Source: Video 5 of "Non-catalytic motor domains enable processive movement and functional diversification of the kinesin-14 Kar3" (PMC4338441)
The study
The authors purify the budding yeast motor protein Kar3 together with its non-motor partner, Cik1 or Vik1, and image single motors on microtubules in vitro. Cik1 has a globular head that resembles a motor domain but cannot bind or hydrolyse ATP. They test what this head contributes, using truncated and engineered versions.

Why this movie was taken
It shows a mutant motor, Cik1 1–521–Kar3, in which part of the globular Cik1 head at the carboxy-terminus is removed; the companion Video 4 shows the full-length motor. There are no cells. Kar3 carries a HaloTag labelled with the red dye TMR, shown here in grey, so bright spots are labelled motors. They interact with taxol-stabilised microtubules fixed to the glass, in 5 mM ATP. Single-colour TIRF, single panel; the microtubules are not shown in a separate channel. The number at upper left is the frame number (1 to 200). The caption says frame rate is as in 'Video 5', apparently meaning Video 4: 273 ms per frame, about 54 s in total. Scale bar 3 µm.

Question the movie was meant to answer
How do motors with the truncated Cik1 head behave on microtubules in the presence of ATP?

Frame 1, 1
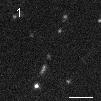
Kar3 is a kinesin-14, a motor family that generally moves toward microtubule minus ends. It pairs with Cik1 through a coiled coil, so each heterodimer has only one head that hydrolyses ATP. A motor with one catalytic head should let go of the track whenever that head enters its weakly bound state, unless something else holds on. The motor-like Cik1 head, which cannot use ATP, is a candidate tether; the related Vik1 head is known to bind microtubules. Here part of the Cik1 head is missing while Kar3 keeps its motor domain and ample ATP, so the test is whether the dimer can still bind, stay bound and travel.

At the start, labelled motors are already on a track. Five signals, including the brightest spot and an elongated patch, fall on one straight oblique line about 9 µm long, almost certainly an unseen microtubule. The truncation therefore does not abolish binding. The patch probably holds several motors close together, or one that shifted during the exposure; the brightest spot may be a cluster. Scattered spots off this line could sit on other microtubules or stick to the glass. One frame cannot separate walking, diffusing and immobile motors, nor show which end is minus.

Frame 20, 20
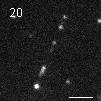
The truncated motors hold the microtubule but shift back and forth along it rather than advancing steadily. Over these 5 s, a signal near the upper end of the line moves toward that end by about 0.7 µm by frame 7, falls back by about 0.3 µm at frame 14, then partly recovers. Its abrupt brightening at frame 7 may mean that a dim motor seen nearby at frame 4 joined it, or that one landed. A dim motor that appears mid-track at about frame 10 slides roughly 0.7 µm outward over the next 2.5 s and is still visible as a faint smear at frame 20. The rate, near 17 µm/min, is well above the 4.6 µm/min reported for Kar3-Cik1 (cited in PMC10281266), which suggests diffusion. Because this motor persists, the brighter signal that appears about 0.9 µm beyond it at frame 19 is most likely a fresh landing.

The elongated patch tightens into one spot by frame 4, brightens abruptly at 12 and shows a dimmer partner again from 16 or 17, so it probably holds at least two motors. The brightest spot and topmost signal stay put, ruling out stage drift. Weakly held dimers, lacking a firm Cik1 anchor, probably slide along the lattice.

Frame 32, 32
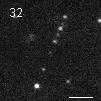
The truncated motors keep sliding in both directions along the lattice and are spreading apart or letting go, with no shared direction of travel. Over these 3.3 s, the signal just below the top moves about 0.3 µm toward the upper end, back by roughly 0.5 µm, then up and down again. Diffusion explains such reversals better than ATP-driven stepping toward the minus end. A dim motor parts from it at about frame 29 and slides some 0.5 µm inward by 31, while its brighter neighbour stays behind.

The lower patch comes apart: its brightness more than halves in one frame at 26, while a dim motor slides off toward the brightest spot by frame 28, and by frame 32 one signal remains near the patch's upper end. The missing motors may have unbound or bleached. The mid-track signal brightens by frame 22, probably from another motor arriving, then halves at frame 29 in one step, as expected if one of two motors let go or bleached.

The faint motor below it persists, wavering by several tenths of a micrometre in both directions.

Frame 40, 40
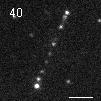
The truncated motors still exchange with the microtubule and slide along it without a common direction. Over these 2.2 s, the mid-track motor and the one left from the lower patch shift about 0.3-0.4 µm toward the brightest spot, while the motor just below the top moves about 0.2 µm the other way. Kar3 stepping toward a single minus end cannot explain both directions; thermal sliding of weakly held dimers probably does.

New signals also appear. The top signal brightens up to frame 37, and by frame 39 a bright one lies about 0.6 µm beyond it, leaving a dimmer one behind. The combined brightness at that end roughly doubles from frame 36 to 39, so one or more motors probably landed there, and one may then have slid outward. The track therefore extends to nearly 10 µm, longer than first estimated. At frame 40 another appears beside the brightest spot, which stays bright, favouring a landing. Of two weak motors between their brighter neighbours at frame 32, the outer one is gone at frame 33, consistent with release or merging, while the inner one slides about 0.3 µm inward and holds on.

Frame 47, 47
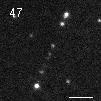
The truncated motors make short visits to the microtubule and slide along it in opposing directions, again without collective travel. Over these 1.9 s, the motor that appeared beside the brightest spot at frame 40 is already lost from there at frame 41, leaving at most a faint signal. The spot does not visibly gain brightness, so the motor probably unbound within a few hundred milliseconds, though bleaching or a fast slide could look similar.

At the upper end, the outermost motor slides back about 0.3 µm by frame 41 and blends with its dimmer neighbour into one bright signal, so brightening here need not mean a landing. The next motor down drifts about 0.4 µm toward that pair, while the mid-track motor ends about 0.25 µm nearer the brightest spot. The dim motors between them blur into a streak at frame 46, as expected if they move during the exposure. Signals appearing off the track for one or two frames are probably free motors briefly near the glass, the pool that supplies landings.

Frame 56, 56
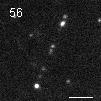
The truncated motors keep redistributing along the lattice without collecting stably at either end. Over these 2.5 s, the outermost bright signal holds until frame 52, but at frame 53 only a dim one remains about 0.3 µm inward, probably the neighbour it had blended with. That end loses about two thirds of its light in one frame. The next motor down brightens at frame 54 and elongates by 55, regaining roughly half of what was lost. One motor may therefore have slid about 1.2 µm inward to join it while another unbound or bleached; losses followed by a separate landing would look the same.

Mid-track, two motors draw close and blur into a streak at frame 50, then partly resolve by frame 55. Nearer the brightest spot, a signal brightens by frame 49 and resolves into two that lie about 0.75 µm apart at frame 55 and 1.1 µm at frame 56, consistent with sliding in opposite directions. The brightest spot stays fixed and does not visibly grow, so it is probably an immobile cluster rather than a minus end gathering walkers.

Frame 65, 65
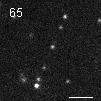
The truncated motors part, meet and let go along the lattice, moving both ways. Over these 2.5 s, the bright elongated signal just below the top shows two lobes at frame 57, confirming that it held more than one motor. It loses about a third of its light at frame 58, so one motor probably released or bleached. What remains drifts about 0.5 µm inward by frame 61, then stays nearly still. A second motor shows faintly between it and the top signal at frame 59, and by frame 62 a clear one lies about 0.5 µm from the top. At frame 63 it is gone while the inner signal brightens, so it may have slid inward and joined that neighbour; the top signal also stays brighter than before, so an outward slide is possible too. The inner signal then drops by more than half at frame 64, through bleaching or loss of one or more motors.

The mid-track pair becomes one compact signal by frame 60, but its combined brightness falls by about a quarter at 58 and stays low, so the dimmer partner more likely let go or bleached than merged. Lower down, a weak motor appears at frame 63, and by frame 65 a signal lies about 0.8 µm nearer the brightest spot. If it is the same motor, it covered that distance in about 0.5 s, too fast for Kar3 stepping but plausible for diffusion.

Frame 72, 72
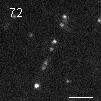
The truncated motors continue to bind, let go and slide on the lattice, and the main change over these 1.9 s is turnover. The motor that lay beside the brightest spot at frame 65 is gone at frame 66. It most likely unbound, although bleaching or merging with the spot remains possible. Farther up, a second motor appears by frame 69 about 0.6 µm from one that keeps its place and brightness, which favours a landing over a split. This new pair stays close without advancing together.

The mid-track signal creeps about 0.2 µm inward, then dims as another signal, first faint at frame 70, becomes bright 1 µm farther out at frame 72. Perhaps one of the motors that met here slid outward within a frame or so; a landing plus bleaching could look the same. The motor below the top moves about 0.35 µm outward, mostly by frame 67, then pauses. A dim off-track signal stays fixed, probably a motor stuck to the glass, so these movements are not stage drift.

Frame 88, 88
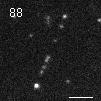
The truncated motors keep exchanging and sliding over these 4.4 s, but some pause long enough to show that they can hold the lattice for seconds. The mid-track motor swings about 0.3 µm inward by frame 74 and back by 0.5 µm by 78, then stays within about 0.1 µm until 86. At frame 87 a signal of similar brightness lies about 0.5 µm farther out, and by 88 it is gone, so the motor probably made a quick outward slide and then unbound; bleaching remains possible. The brighter signal just above it fades to a dim one by frame 75 but persists near the same place, consistent with losing one of several motors. The motor below the top doubles in brightness for the single frame 77, probably a brief visit by a second motor.

Nearer the brightest spot, the pair becomes three signals by frame 85. The group's upper edge extends about 0.5 µm outward and its lower edge about 0.5 µm inward, so the motors spread rather than advance together. The brightest spot gains no obvious signal, again giving no evidence of minus-end accumulation there.

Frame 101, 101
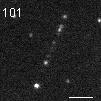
The truncated motors slide toward one another along the lattice, reversing the spread seen near the brightest spot. Over these 3.5 s, the elongated signal separates by frame 90, leaving a faint motor farther out. Its brighter inner part drifts about 0.6 µm toward the brightest spot, while the lowest signals move up to 1 µm the other way. By frame 97 they form one compact, bright signal. One minus end cannot draw motors from both sides, so this again favours diffusion. The merged signal dims by frame 99, probably as a motor unbinds or bleaches.

A mid-track signal is clear at frame 99 but nearly gone by 101, either a brief landing or an excursion by the faint motor below. The motor below the top brightens at frame 97 and resolves into two about 0.5 µm apart by frame 99, consistent with a landing beside it followed by sliding apart. A weak signal just beyond the top at frame 90 is lost by 95, another short visit with no build-up at that end.

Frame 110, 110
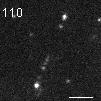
The truncated motors part again on the lower track over these 2.5 s, sliding in opposite directions. The compact bright signal there holds its place until frame 105, then becomes two at 106. One lies about 0.4 µm nearer the brightest spot and is 0.8 µm nearer by 109, while the other stays about 0.2-0.3 µm outward of the original site. If it is the same motor, the inward one covered that distance in little more than a second, far faster than Kar3-Cik1 stepping, so diffusion remains the better reading. A faint motor farther out closes on the pair from the other side, and by 109 three signals form a row.

The outermost signal brightens abruptly at frame 105 and is still bright at 110. The inner motor of the pair below it is missing at 105, dim at 107 and gone by 109, so it may have moved outward. However, it would have had to pass its neighbour and cover almost 2 µm in one frame, and the total light at that end rises, so a new landing is likelier. This gain is too short to establish minus-end accumulation, yet does not exclude it.

The dim mid-track motor wavers by about 0.3 µm both ways, then disappears between frames 109 and 110, probably by unbinding, though bleaching would look the same.

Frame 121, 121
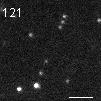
The truncated motors undo the build-up at the outer end of the track over these 3.0 s. The bright outermost signal elongates by frame 115, and a second motor draws steadily inward from it, so by 121 a dimmer outer motor and this one lie about 0.7 µm apart. The next motor down barely moves, so the signal probably held at least two motors and one slid inward. This weakens the case for minus-end accumulation there, as diffusion readily carries motors back out.

Lower down, three signals become two by frame 114. The inner one holds nearly still, brightens at 119, then shifts about 0.5 µm toward the brightest spot by 121, while its neighbour stays put, so the motors move independently. Beside that spot, a motor clear at frame 113 lies closer at 115 and is gone by 117. The spot itself brightens by roughly a tenth from frame 116, so the motor probably slid up to it and lodged there for a second or two.

A fixed off-track signal more than doubles at frame 118 without moving, probably as another motor sticks beside it, though a dark dye could have recovered. A very bright signal appears off the track at 121, probably an aggregate landing on the glass or another microtubule.

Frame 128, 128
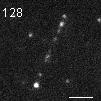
The truncated motors slide toward each other near the outer end while fresh ones probably bind mid-track over these 1.9 s. Of the three motors there, the outermost stays put, while the second moves about 0.3 µm inward and the third about 0.4 µm outward. They draw together by frame 126 and form one compact, brighter signal at 128. Neighbours approaching from opposite sides on one track again fit diffusion, not shared minus-end walking.

In the formerly empty middle, a dim motor appears at frame 127 and remains at 128, when another lies about 1 µm farther out, close to the merged pair. Both are probably landings, though the second could be a motor slipping out of that pair. Farther down, a flickering signal becomes a faint streak stretching outward at 128, as expected if a motor slid during the exposure or a second landed. The motor nearest the brightest spot barely moves.

The very bright off-track signal is gone by frame 122, so it was a passing aggregate rather than a stable landing.

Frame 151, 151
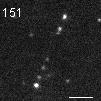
The truncated motors regroup repeatedly near the outer end without escaping in one direction, while some elsewhere hold the lattice for seconds over these 6.3 s. The compact signal below the outermost motor comes apart by frame 136 as one part shifts outward. The group then brightens in its middle at 139, spreads at 143 and brightens at its inner edge by 147. By 151 the two outer signals have become one bright spot and the inner signal has drifted about 0.3 µm inward. Such regrouping fits diffusion and argues against stable minus-end accumulation.

The dim motor farther in gives a clear reversal. It creeps about 0.6 µm inward from frame 132 to 148, about 8 µm/min on average, then slides about 0.8 µm back outward by 151, frame by frame. Another motor halfway along the track barely moves but dims by 143. A dimmer partner leaves its side at 133 and slides about 1.1 µm outward by 135, then is lost after 136. Near the brightest spot, extra signals come and go, as expected from brief landings and sliding.

A fixed off-track signal drops abruptly at 137 to the level it had before it brightened at 118. An extra dye there bleached, blinked or left, so not every loss of brightness means unbinding from the track.

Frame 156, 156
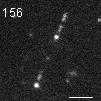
The truncated motors abruptly gather at one inner site, probably through fresh binding, while their neighbours slide apart over these 1.4 s. The dim motor inside the second signal blurs into an inward streak at frame 152. By 153 a bright signal lies about 1.1 µm inward of that second signal, and it stays within about 0.1 µm through 156. It far outshines the dim motor while the second signal is still bright at 153, so one slide cannot easily explain it. More likely a cluster or several motors landed there. The second signal then dims and stretches, perhaps as its motors part or one leaves.

The outermost bright spot resolves into two dimmer motors about 0.5 µm apart at 156, another build-up at that end undone within seconds. Nearer the brightest spot, one motor shifts about 0.4 µm outward by 153 and largely returns by 154, consistent with diffusion. The motor above it blurs into a streak along the track at 152, and at 153 a signal lies about 0.4 µm farther out, just short of the next motor. By 154 only that next motor remains, no brighter than before, so the sliding motor probably unbound or bleached.

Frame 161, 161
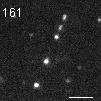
The truncated motors lose hold of the lower track, and a much brighter complex then probably lands mid-track, over these 1.4 s. The motors beside the brightest spot dim at frame 157 and are gone by 158, while that spot does not visibly brighten. They probably unbound, as bleaching would have to strike both almost together.

The dim mid-track motor stays within about 0.2 µm through frame 160. At 161 a far brighter signal lies on the track about 0.3 µm inward of it. No comparably bright signal left elsewhere on the track, so a preformed cluster arriving from solution fits better than sliding motors meeting. One frame cannot show whether it will stay.

At the outer end, the two motors merge at frame 159, separate by about 0.7 µm at 160 and lie close again at 161, consistent with rapid diffusion. The bright inner signal that appeared at 153 stays within about 0.15 µm, so this probable cluster holds the lattice without walking.

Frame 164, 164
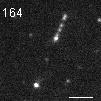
The truncated motors spread into a chain near the outer end, while the very bright mid-track complex makes only a fleeting visit. It is already gone at frame 162, leaving a dim signal about 0.25 µm outward, near the previous resting place of the dim motor, which probably survived the encounter. The complex was therefore most likely an aggregate that touched the lattice or nearby glass without binding stably; bleaching of so many dyes within one frame is unlikely.

Farther out, the elongated second signal resolves by frame 162 into two motors, about 0.6-0.8 µm apart through 164. The bright inner signal shifts about 0.2 µm inward by 162 and gains a dim neighbour roughly 0.4 µm outward that flickers but persists. One motor probably slid off this cluster, though a landing beside it is possible. The outermost pair stays within about half a micrometre. Close neighbours thus share a track without advancing together, again favouring diffusion.

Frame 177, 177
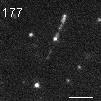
The truncated motors keep sliding along the lattice, and over these 3.5 s one probably makes a fast run within a single exposure. The dim mid-track motor stays within about 0.2-0.3 µm through frame 175, joined briefly at 169-171 by a fainter signal about 0.6 µm inward. At 177 a thin streak extends about 1.2 µm outward from its place, along the track. ATP-driven Kar3 stepping could not cover that distance in 273 ms, so diffusion is likelier, whether the dim motor or a newly landed one made the run.

Beside the brightest spot, a motor is clear about 0.75 µm away at frame 171. A fainter signal lies about 1.8 µm away at 173 and is lost by 177, probably an outward slide followed by release. Near the outer end, the pair closes up by 166 and spreads again by 171, while the bright inner cluster barely moves.

The fixed off-track signal that dimmed at 137 brightens again at 165-166 without moving and stays bright. It now outshines its earlier peak by about half, so one dye blinking back on cannot account for it, and one or more further motors probably stuck there.

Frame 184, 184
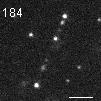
The truncated motors show a clear excursion along the track, with one leaving the dim mid-track motor and moving outward over these 1.9 s. At frame 178 the streak has become two signals about 1 µm apart. The inner one holds its place, while the outer one lies about 0.4 µm farther out at 179. By 180 it is gone, so it probably unbound or slid on into the bright inner cluster. The streak was therefore probably a second motor, newly landed or split from the dim one, rather than the dim motor itself running. The dim motor then slides the opposite way, about 0.4 µm inward by 182.

The two dim motors between that cluster and the outer pair become one faint signal by 181-182, through merging or release. The outer pair is about 0.5 µm apart at 182 and 0.85 µm at 184, when the outermost signal also brightens; motors there may be sliding apart in both directions. At 184 a probable landing appears about 1 µm inward of the mid-track motor. Exchange and diffusion still dominate, without collective travel.

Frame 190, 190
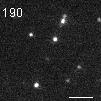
The truncated motors undo another build-up at the outer end of the track over these 1.6 s, again by sliding in opposite directions. The bright outermost signal loses its lead by frame 186 as the pair becomes one elongated patch, and by 190 the brightest part lies about 0.6 µm inward, with a dim motor left at the old position. The outer signal therefore probably held at least two motors, one or more of which slid in to meet the neighbour. A faint motor farther in holds until 187, then probably moves about 0.4 µm outward to the patch's inner edge, though a motor slipping inward from the patch could look the same.

Mid-track, the motor that landed at 184 shifts about 0.4 µm toward the dim motor at 185 and blends with it. Only one dim signal remains at 186, so one motor probably unbound or bleached after roughly half a second. The survivor drifts about 0.5 µm outward by 190. The bright inner cluster barely moves.

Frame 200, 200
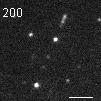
The truncated motors end the movie as they began it, holding the lattice and sliding without sustained travel. Over these 2.7 s, the outer group's brightness shifts outward until its signals are nearly equal at frame 195, then returns inward by 197. At 200 it is a dimmer chain of three signals about 1.4 µm long, probably because motors spread and one or more unbound, though bleaching or blinking could contribute. The mid-track motor slides about 0.5 µm outward by 193 and about half of that back by 197. Another dim motor appears about 1.4 µm inward of it at 200, probably a landing. A fixed off-track signal dims by 197, again showing that dye loss or blinking can mimic release.

Taken together, this mutant binds, but its reversals and dissolving gatherings fit diffusion. The missing part of the Cik1 head is therefore probably needed to turn Kar3's ATP cycle into processive stepping, although unmarked polarity and crowding could hide slow net drift.

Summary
Kar3 pairs with Cik1 to form a motor with only one ATP-using head. Such a head lets go during part of each cycle, so processive walking should need a second grip, which the Cik1 head could supply. Here part of that head is missing.

The truncated motors still bound: at frame 1 several already lay along one inferred microtubule. Throughout about 54 s they landed, slid both ways, met, separated and were lost. Some visits lasted one frame, but a mid-track motor can be followed from 19 to 87, about 18 s. Motors spread apart near the brightest spot by frame 88 (24 s), came together by 97 (26 s) and parted again from 106 (29 s). The gain at the outer end at 105-113 dispersed by 121 (33 s).

A bright probable cluster landed at 153 (42 s) and remained to the end. The brighter complex at 161 (44 s) was gone one frame later. At 200 the outer motors formed a dim chain. No signal crossed the track steadily, and the brightest and outermost sites stayed occupied.

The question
The truncated motors bind in ATP and move as expected for diffusion, not for processive walking. Reversals (7-14, 22-32, 132-151), neighbours moving in opposite directions (32-40, 90-97, 106-109, 122-128) and dispersing gatherings (113-121, 151-156, 184-190) support this best. Well-followed motors spread at roughly 0.01-0.02 µm²/s. In the companion movie of the full-length motor, at the same frame rate, signals all drift one way, the well-followed ones at about 3-6 µm/min with almost no reversals. The published speed, 4.6 µm/min (cited in PMC10281266), predicts about 4 µm of one-way travel in 54 s; no motor here shows it.

Crowding, bleaching and possible blinking obscure identities, and polarity is unmarked, so slow net drift remains possible. One microtubule per construct cannot prove that the missing Cik1 segment is needed for processivity, nor whether ATP hydrolysis influences the sliding.

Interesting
1. The truncation seems to cost direction more than grip. Some motors hold the lattice for well over 10 s while wandering, so the rest of the dimer may provide a diffusive hold, and the Cik1 head may couple it to stepping. Confidence is moderate for long holding, low for the mechanism, because meeting motors could swap identities. Test: dwell times and diffusion of both motors in ATP, ADP and AMP-PNP, at lower motor density.

2. The lower half of the track falls to less than half its earlier brightness after about frame 157, while the upper part stays bright. Motors there vanish without reappearing farther out, so loss rather than transport is the likelier cause; a weak end affinity or chance could add to it. Confidence is moderate for the pattern, low for its cause. Test: average occupancy over many polarity-marked microtubules.

3. The bright inner cluster shifts about 0.35 µm inward in 13 s, but more than half of this is one step at 161-162, when a motor appears on its outer side. A motor slipping off one side would move the cluster's centre without any walking. The remaining creep, under 1 µm/min, is slower than full-length Kar3-Cik1. Confidence in weak grouped walking is low. Test: polarity-marked microtubules, counted motors per cluster, and ATP versus ADP.

